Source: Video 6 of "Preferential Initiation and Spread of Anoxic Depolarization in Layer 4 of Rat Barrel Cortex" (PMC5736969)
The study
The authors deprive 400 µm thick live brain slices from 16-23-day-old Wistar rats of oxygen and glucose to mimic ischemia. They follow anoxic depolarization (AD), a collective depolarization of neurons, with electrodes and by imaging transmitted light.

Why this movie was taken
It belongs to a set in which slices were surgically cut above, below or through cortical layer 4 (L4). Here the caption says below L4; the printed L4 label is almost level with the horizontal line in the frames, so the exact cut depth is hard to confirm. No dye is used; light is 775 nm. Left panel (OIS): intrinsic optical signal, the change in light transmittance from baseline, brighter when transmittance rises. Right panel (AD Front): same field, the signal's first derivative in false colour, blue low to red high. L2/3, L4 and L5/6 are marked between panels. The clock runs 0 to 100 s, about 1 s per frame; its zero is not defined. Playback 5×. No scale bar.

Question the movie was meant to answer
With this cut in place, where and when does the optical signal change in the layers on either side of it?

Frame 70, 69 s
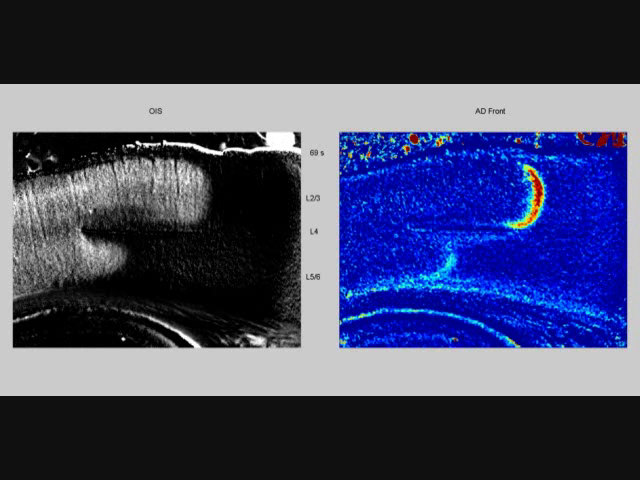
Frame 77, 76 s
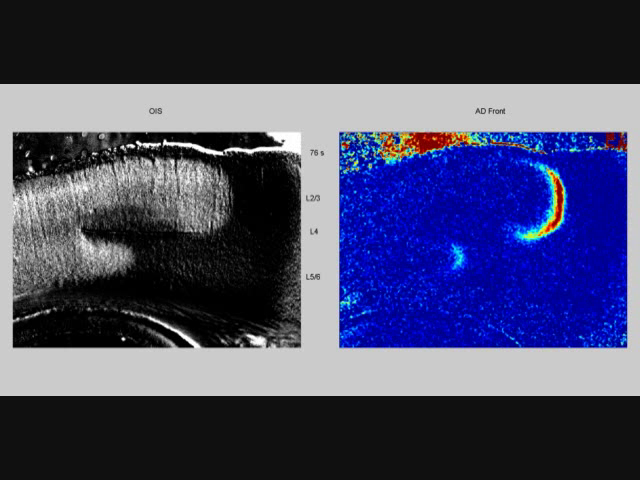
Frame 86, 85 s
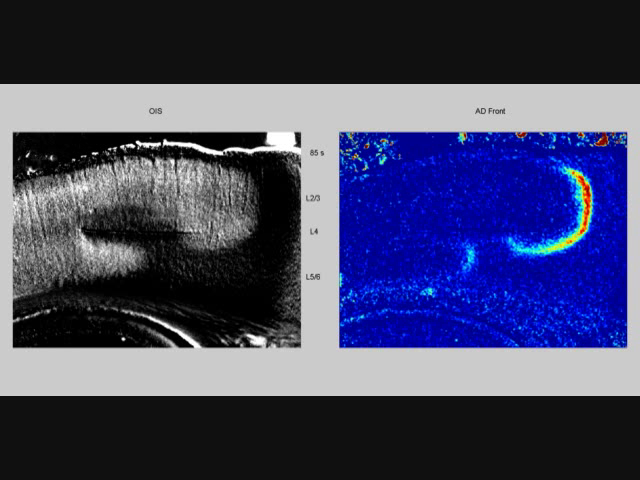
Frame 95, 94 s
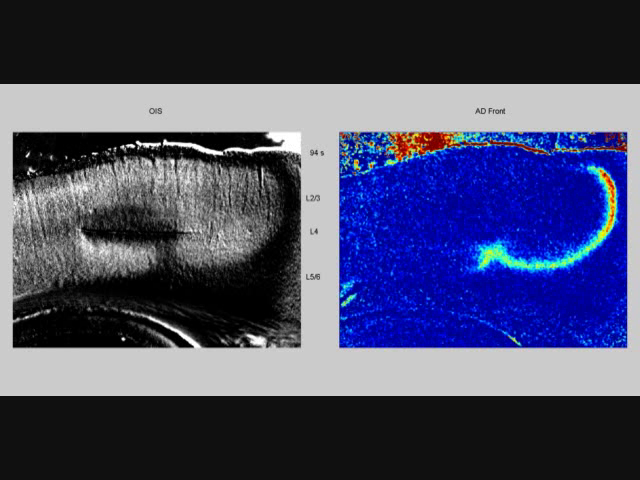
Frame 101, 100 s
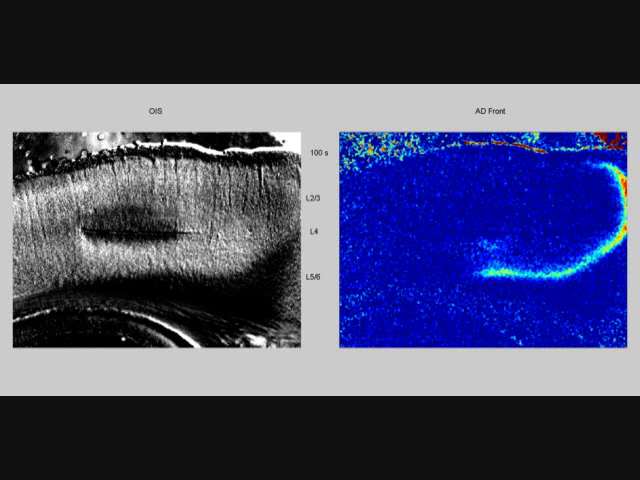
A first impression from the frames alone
The upper wave rounds the cut's far end and travels backward beneath it, faster and stronger than the original deep front. Seen: the deep end of the L2/3 rim sinks past the line level by 76 s, hooks back by 85 s and heads toward the slow front. The sinking rim has a higher derivative and advances faster than the creeping patch. Inference: deep cells respond more briskly when driven by a broad, strong source, so source strength and front shape affect L5/6 speed. It also shows an obstacle bending AD into a hook, as in other excitable media. Failure to restore gradients would prevent the re-entry possible in tissue that recovers.

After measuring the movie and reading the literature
Dying wave turns back beneath a cut
In one oxygen-starved slice of rat cortex, the wave of collapse passes around the far end of a cut and spreads down and back beneath it, mostly about 1.5 times faster than the isolated wave creeping under the cut; the cause of the difference was not tested.

When a cortical slice loses oxygen and glucose, depolarization spreads from layer 4 into the layers above and below. Here a cut separates layer 4 from the deep layers over part of the field. The wave splits on it: a strong upper front runs on, a faint deep patch creeps beneath. The first reader saw the upper front round the far end and return under the cut, faster and stronger than the patch.

What is untested comes first. This is one event in one slice, and nothing in the movie separates contact with layer 4 from place, time or source strength. Cause is inference.

The path is seen. The rim passes the cut level at about 74-80 s, turns back at 82-94 s and merges with the patch near 95 s. At matched depth the descending hook is faster than the patch in 6 of 6 depth bins; the backward limb is faster in 4 of 5 and slower nearest layer 4. Drift, smoothing and display do not account for this. The hook's higher derivative than the patch is mostly the same speed difference again.

The authors' account is that contact with layer 4 speeds the deep layers. Shallow L5/6 fits: the patch is slower than both the earlier, connected deep front and the descending hook in 4 of 4 bins, and the hook slows as it turns beneath the cut. Deep L5/6 does not fit: there the connected front had already slowed to 0.6-0.8 mm/min, no faster than the patch, while the hook kept 1.2-1.3. So the hook is not merely the old speed restored. The right side of the slice, or later time, may be more susceptible, since L2/3 also runs slowest at the far left.

The reader's refuter, equal speeds at matched curvature and depth, is not met for hook against patch. But curvature itself has no measurable effect, so 'front shape' is unsupported. Source strength remains possible, untested.

Rounding a cut end appears in 2 of 2 other cut movies, quick rounding in 0 of 2. In Video 5 the front crawls at about 0.2 mm/min; in Video 7 the backward front is slower than the oncoming one.

The paper already reports fronts moving around cuts and layer-4 acceleration, and Figure 4B plots this slice with its hook. Curling of blocked fronts is known for spreading depression. Re-entry is speculation: one collision, then the movie ends. What remains new is a small speed-by-depth comparison that the layer-4 account explains only partly.

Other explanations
1. Broad strong source sets L5/6 speed (first reader). For: the hook keeps its speed at depths where the pre-cut front does not, and the backward limb is fast without L4 directly above. Against: derivative/speed is higher for the pre-cut front, so a steeper front was not faster; Videos 5 and 7 show slow rounding fronts. Not separable here; about 15%.
2. Front shape (curvature). Fitted slope about 0 within hook and under-cut groups, and at similar high curvature the backward limb is about 1.35 and the under-cut front 0.85. Not supported as cause; <5%.
3. Place or time: tissue on the right, reached later, is more susceptible. For: L2/3 speed rises from 1.75 at far left to 2.1-2.4 further right, and the hook exceeds the pre-cut front in deep L5/6. Against: L2/3 above the cut is as fast as on the right while the deep front below it is slow, and the under-cut front does not speed up from 52 to 86 s. About 15%, mainly for hook versus pre-cut.
4. Cut damage slows tissue beside it. For: dead zone; the backward limb is slow (0.6-0.8) within 250 um of the L4/5 border. Against: OIS step similar, speed flat with depth. About 12%.
5. Mutual acceleration before collision. Seen in both fronts after about 90 s; may inflate the deep backward limb, cannot explain x=180-240.
6. Vertical spread simply faster than horizontal. Against: at matched depth, the most vertical parts of the hook (nx near 0) are not fastest.
7. Display, drift or illumination artefact: rejected.

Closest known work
PMC5736969 (source, opened): same rounding, same L4 account; left over is only a local speed and depth comparison in one slice.
PMC2659426 (opened at passages): spreading depression broken by local block curls at its open end in chicken retina, and reverberating cortical waves anchor to a lesion. Same: blocked front turns round its end. Differs: true spirals in recovering tissue; here one turn and one collision.
PMC7393358 (opened at passages): direction changes in mouse cortex in vivo, cites waves circling the ischemic core; no laminar cut.
PMC5602748 (opened at passages): velocity tends to track susceptibility; background only.
PMC7643106 (opened at passages) and PMC10034194 (opened at passages): same group and slice model, no surgical cuts in the passages read.

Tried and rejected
Rejected after the depth-matched test: my first statement that the hook simply resumes the deep front's ordinary speed; true only in shallow L5/6. Rejected: curvature as cause; vertical anisotropy; stronger derivative as independent evidence for hook versus under-cut; a general rule that rounding fronts are fast (0 of 2). Uncut Video 1 deep speeds range about 2.2-5.6 mm/min and mostly fall with depth, so absolute speed differs between slices. Video 4 arrival map failed. Video 2 not opened (limit of five). Re-entry cannot be tested: the movie ends shortly after the fronts merge. The ten searches turned up no paper that measures AD speed around a laminar cut end.

